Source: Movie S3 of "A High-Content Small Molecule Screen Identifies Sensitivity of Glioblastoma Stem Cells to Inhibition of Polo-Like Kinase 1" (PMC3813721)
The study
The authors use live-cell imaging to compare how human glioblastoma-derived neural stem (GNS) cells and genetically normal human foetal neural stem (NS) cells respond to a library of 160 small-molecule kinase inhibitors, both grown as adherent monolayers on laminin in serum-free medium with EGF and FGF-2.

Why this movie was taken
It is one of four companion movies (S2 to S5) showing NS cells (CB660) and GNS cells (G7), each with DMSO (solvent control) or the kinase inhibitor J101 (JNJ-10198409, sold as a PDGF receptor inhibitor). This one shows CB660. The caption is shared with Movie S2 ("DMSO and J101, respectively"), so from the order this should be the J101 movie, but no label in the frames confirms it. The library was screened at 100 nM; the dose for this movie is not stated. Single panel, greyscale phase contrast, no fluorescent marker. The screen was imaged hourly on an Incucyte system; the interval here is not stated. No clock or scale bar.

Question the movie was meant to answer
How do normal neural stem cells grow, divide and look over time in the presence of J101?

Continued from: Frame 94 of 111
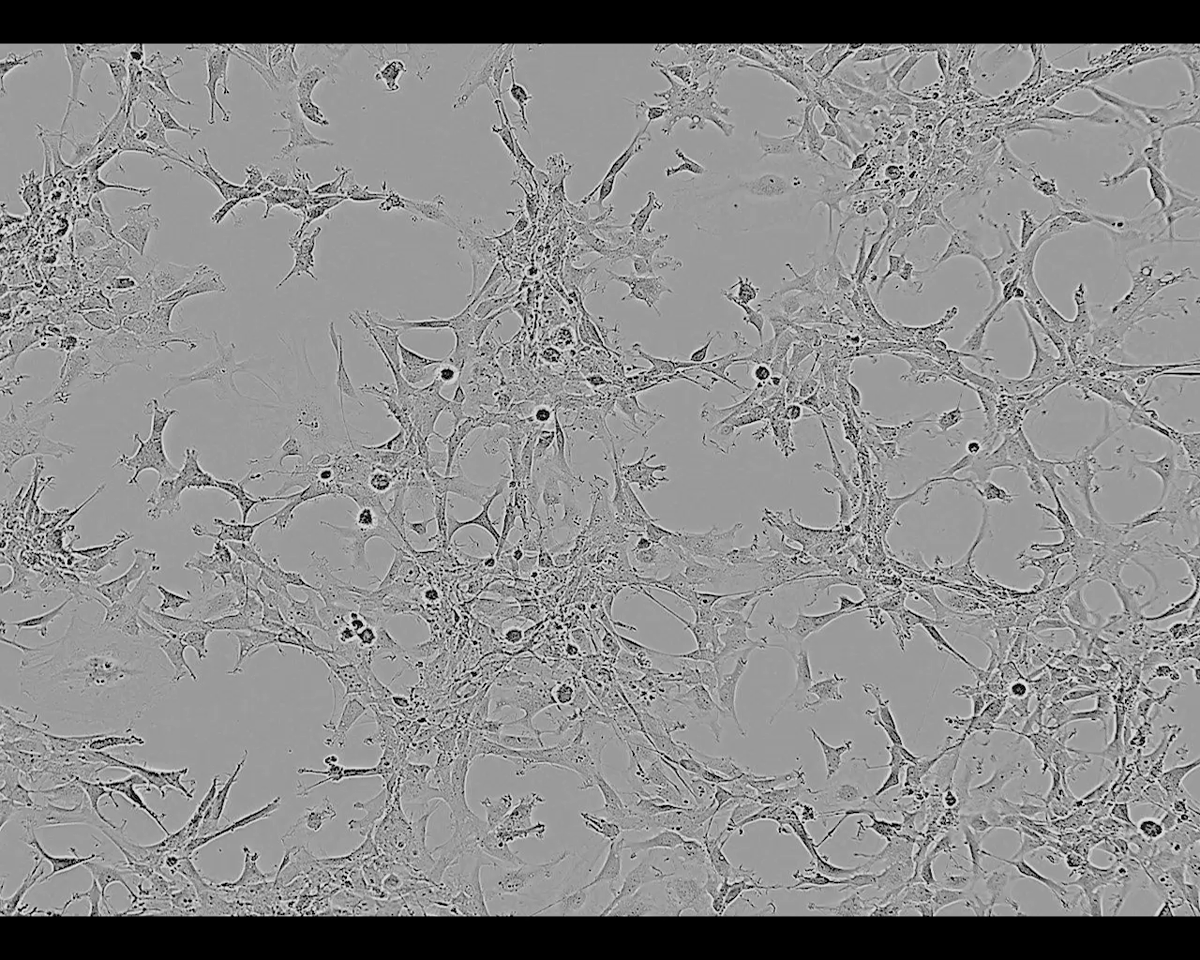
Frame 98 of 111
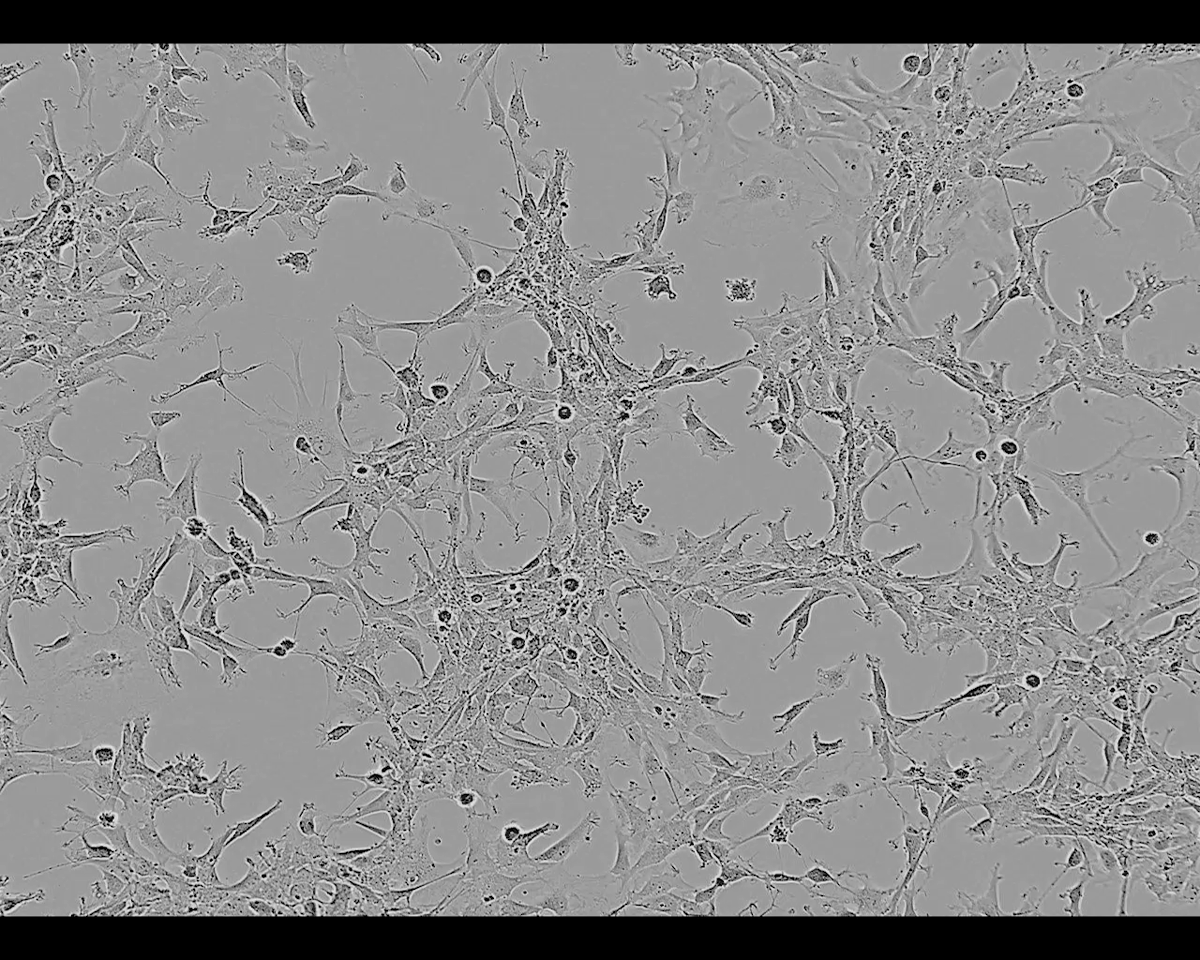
The NS cells keep resolving their rounded states. The knobbly cell in the left-central clearing is gone by frame 96, and two adjoining spread cells lie there, probably daughters re-adhering, since its rounding began only at 89. The larger sphere on the cord above it, round at 91 and 94, is two-lobed by 96 and merges into the cord by 98, so it too probably cleaves and re-adheres. At the lower-left clearing's edge, a cell not round at 94 is a sphere at 96 and a tight pair at 98, within two imaging intervals.

The cluster of several bodies is gone by 96, with only low, granular cells nearby. Respreading is plausible, but detachment cannot be excluded, so multipolar division remains unproven. The large lower-right sphere also disappears by 96, its fate unseen.

Two spheres beside the central stream stay round, keeping a slow subset, while a cell bridging the upper-left chain to the stream rounds up by 98, showing continued mitotic entry.

Isolated cells in the upper clearings contract into knobbly bodies, probably through cortical actomyosin contraction; mitotic preparation and early death remain alternatives.

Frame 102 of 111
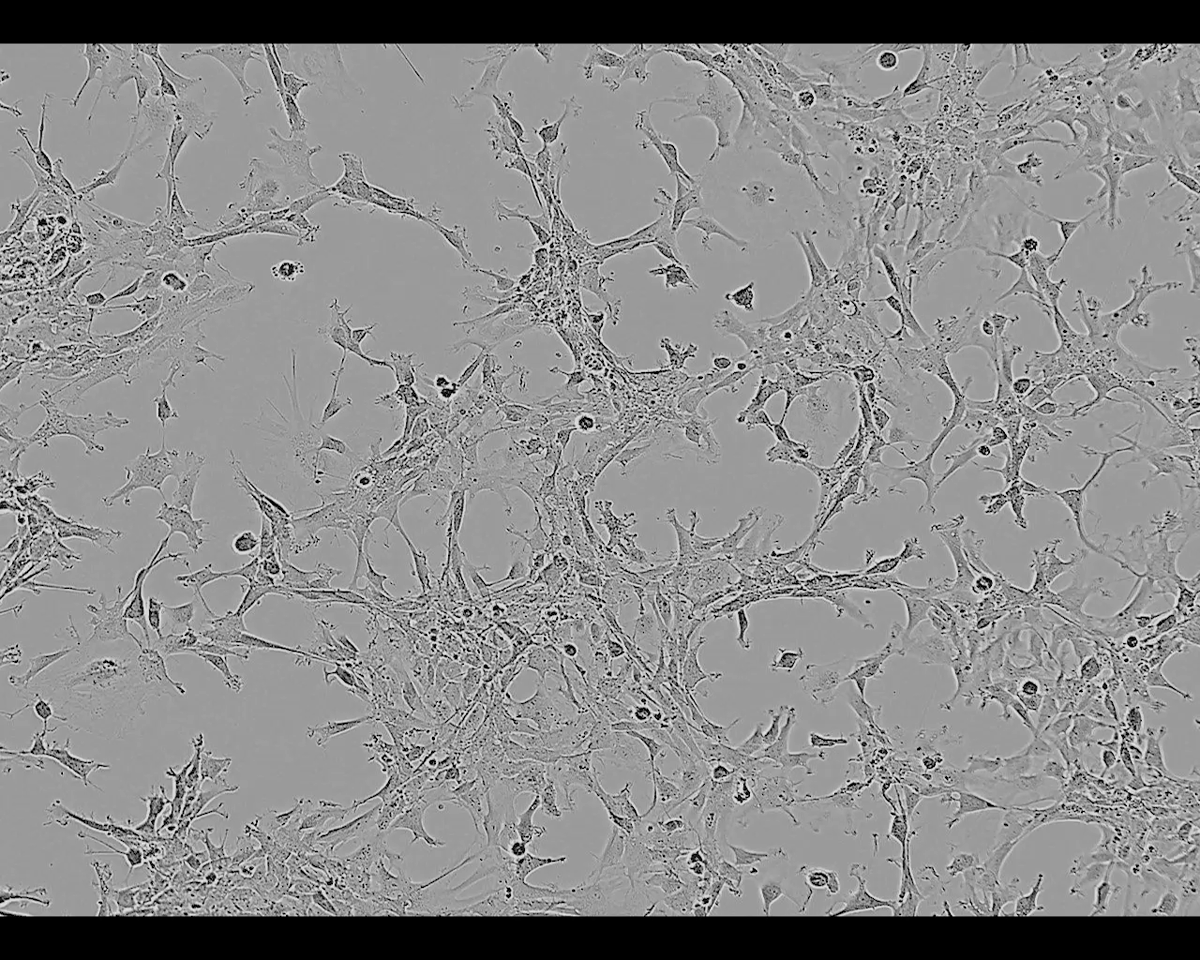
The NS cells complete more divisions, and most contracted cells in the upper clearings turn out to be viable. At the central clearing's right edge, a dark rounded cell at frame 98 is a tight pair by 100 and two spread, linked cells by 102, probably daughters re-adhering. Left of the central stream, a cell still round at 100 becomes a close pair by 102, so one of the slower cells also appears to cleave. Its neighbour, beside the stream, stays round throughout, keeping delay confined to a subset.

Of the isolated knobbly cells, two become angular or branched, which favours reversible actomyosin contraction over death. The third spreads at 100, then is a blebbed sphere by 102, entering mitosis or dying.

Two very broad, flat cells, in the upper-right and lower-left clearings, hold their place while neighbours cycle and migrate. They may be polyploid, senescent or differentiating. Above the central clearing, spreading cells broaden the taut bridge, but wide gaps remain.

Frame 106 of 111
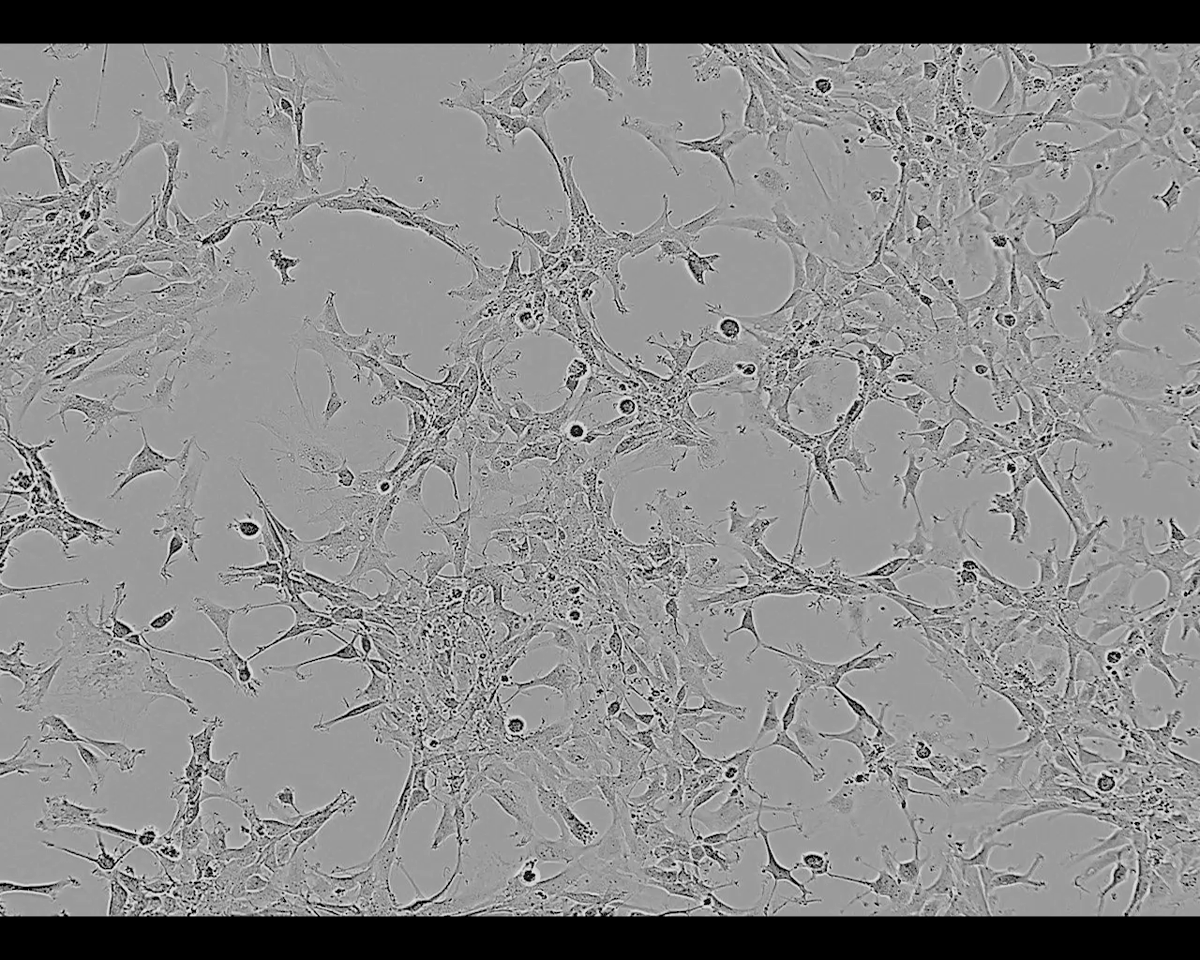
The NS cells keep resolving rounded or contracted states, and the blebbed sphere I left between mitosis and death in the upper-left clearing now looks viable. It stays compact at frame 104, then extends spiky protrusions by 106, suggesting reversible cortical contraction rather than apoptosis. The angular contracted cell in the upper-central clearing instead seems to become a large, smooth sphere by 106, probably entering mitosis. The tight pair left of the central stream has blended into spread cells by 104, supporting cleavage, while the sphere beside the stream persists, keeping delay in a subset.

Adhesion also recovers quickly: in the left clearing, a small refractile cell at 104 is apparently a teardrop with a process by 106. Right of the central clearing, a cord thins to a fine process, probably under tension, while cells in the gap below link into a branched chain. The two broad, flat cells stay put, without dividing.

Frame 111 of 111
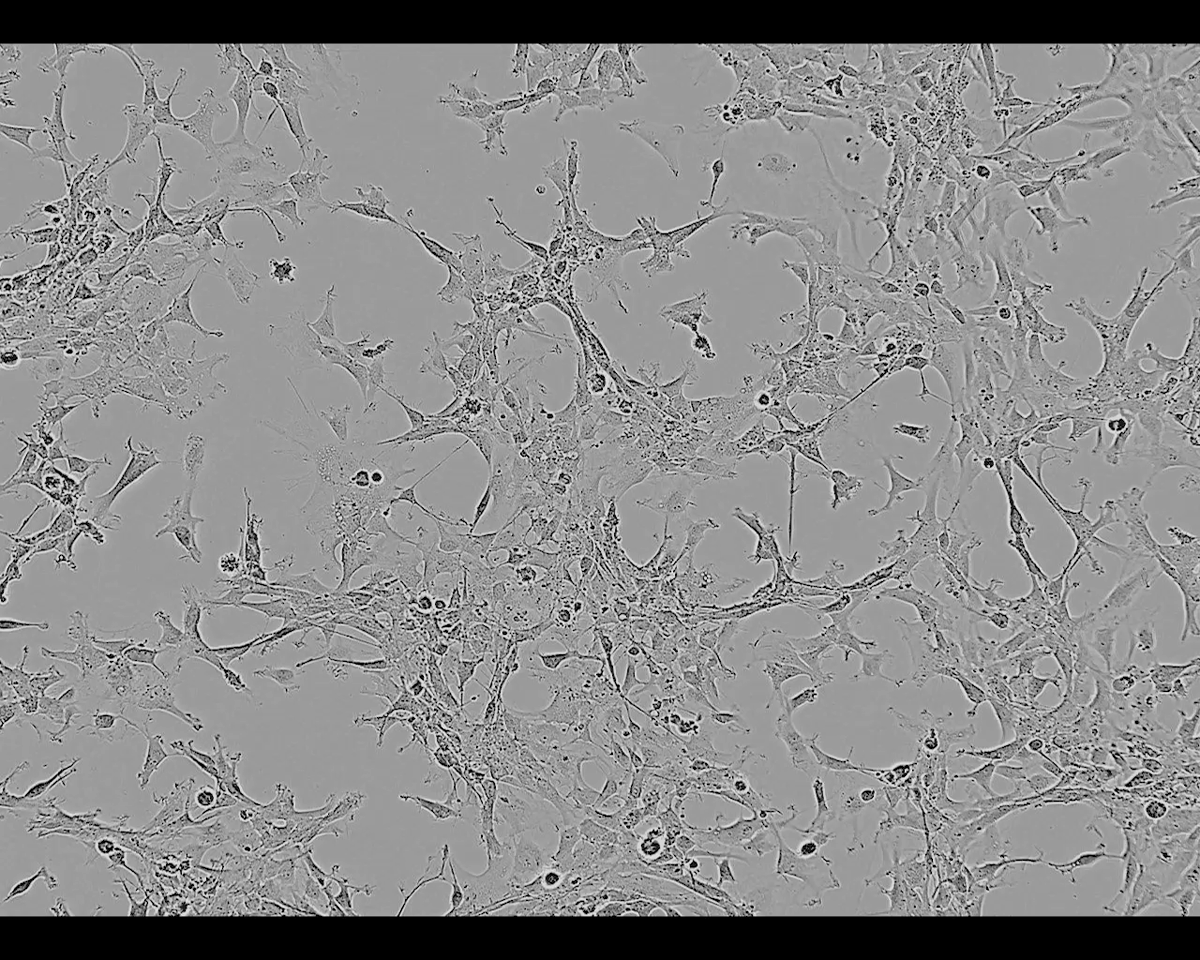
The NS cells end the movie still cycling, dying and migrating together. The large sphere in the upper-central clearing gives way to a knobbly body by frame 109 and a spread cell touching a blebbed one by 111, probably daughters re-adhering. The long-lived sphere beside the stream is gone by 109, its outcome hidden. Two spheres at the bottom stay round throughout, so delay or arrest persists in a subset.

The clearest death is in the lower-left clearing, where a small contracted cell is a cluster of granules at 109 and gone by 111, fitting apoptosis and detachment. In the left clearing, the teardrop cell keeps its hold against a spread neighbour, while a different rounded cell beside the adjoining cord is a sphere at 109 and blebs heavily by 111, either dividing or dying. The spiky upper-left cell stays contracted, so I called it viable too soon.

A strand to the hub above the central clearing parts, as does the upper-left arch, probably under tension. Open gaps remain about as extensive as at frame 59, whereas in the companion NS movie, probably DMSO, they shrink. Round cells number about 24 against 4 there. Both differences would fit a modest J101 effect, but this is one field per condition and the labels are inferred.

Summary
Human foetal neural stem cells crawl on laminin, pull on one another through actomyosin and divide by rounding up, cleaving and re-adhering; EGF and FGF-2 are supplied to keep them cycling. The 111 frames contain 52 distinct exposures, each held for two or three frames, so if imaging was hourly they span about two days. At frame 1 the cells form a fairly dense, mostly spread layer with almost none rounded. Round cells jump to about 13 at frame 14, peak near 50 at 44 to 46, halve by 59 and settle at roughly 15 to 27 until 111. Some stay round for four or more exposures, but others round and cleave within two (55 to 59, 72 to 76, 94 to 98). Likely metaphase plates followed by furrows (44 to 46, 74 to 76) show working spindles and cleavage. One giant cell appears to divide in three (36 to 40). Meanwhile the layer gathers into cords and clumps around wide gaps. Some cells die, most clearly at 106 to 111 and probably at 46 to 51, but many blebbing or contracted cells recover.

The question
Largely answered, with the treatment inferred. The labels are absent, but caption order and the companion movies fit this being J101 and Movie S2 DMSO. Beside S2, normal cells here round earlier (about 13 versus 2 at frame 14), peak higher (about 50 versus 23) and stay above it to the end (about 24 versus 4). Cells linked as round for three or more exposures are also commoner (about 11% versus 3%). Their gaps do not close, while those in S2 shrink. So J101 probably delays mitosis in a subset and slows filling of the layer, without a complete or lasting block. The glioblastoma cells differ sharply: in S5, probably J101, round cells climb from about 20 to 200 and cluster, against fewer than 50 in S4. Normal cells are therefore relatively spared. Cords and gaps also form in S2, so they are not by themselves a drug effect. Each condition is one field, dose and interval are unknown, and nothing shows which kinase is hit here.

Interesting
The rounding comes as a wave in both normal-cell movies, but is larger and earlier here. Shared feeding or handling may partly synchronise the cells, with the compound slowing their passage through mitosis until cells adapt or compound is lost. I am confident of the wave, less so of its cause. A later paper states that this compound arrests glioblastoma-derived stem cells by inhibiting Plk1 phosphorylation (PMC6162497), so partial Plk1 loss is a reasonable guess. Histone-reporter imaging, phospho-Plk1 staining, compound replenishment and washout would test it.

Some very large cells divide or recover abnormally. One yields three rounded bodies that begin to spread (36 to 40). Another, granular and contracted from about 55, becomes a sphere at 81 and flattens into a multilobed, then broad body by 89, perhaps after mitotic slippage or failed cytokinesis. Broad, flat cells at frame 1 suggest such cells may predate the drug. Histone and membrane reporters with DNA-content measurement would show whether they are polyploid.

The layer condenses into cords whose strands part and draw back. Contractility may be outpulling laminin adhesion, perhaps as laminin is depleted; because S2 does the same, this is probably culture behaviour. Traction-force imaging, low-dose ROCK or myosin inhibition and fresh laminin would test it.

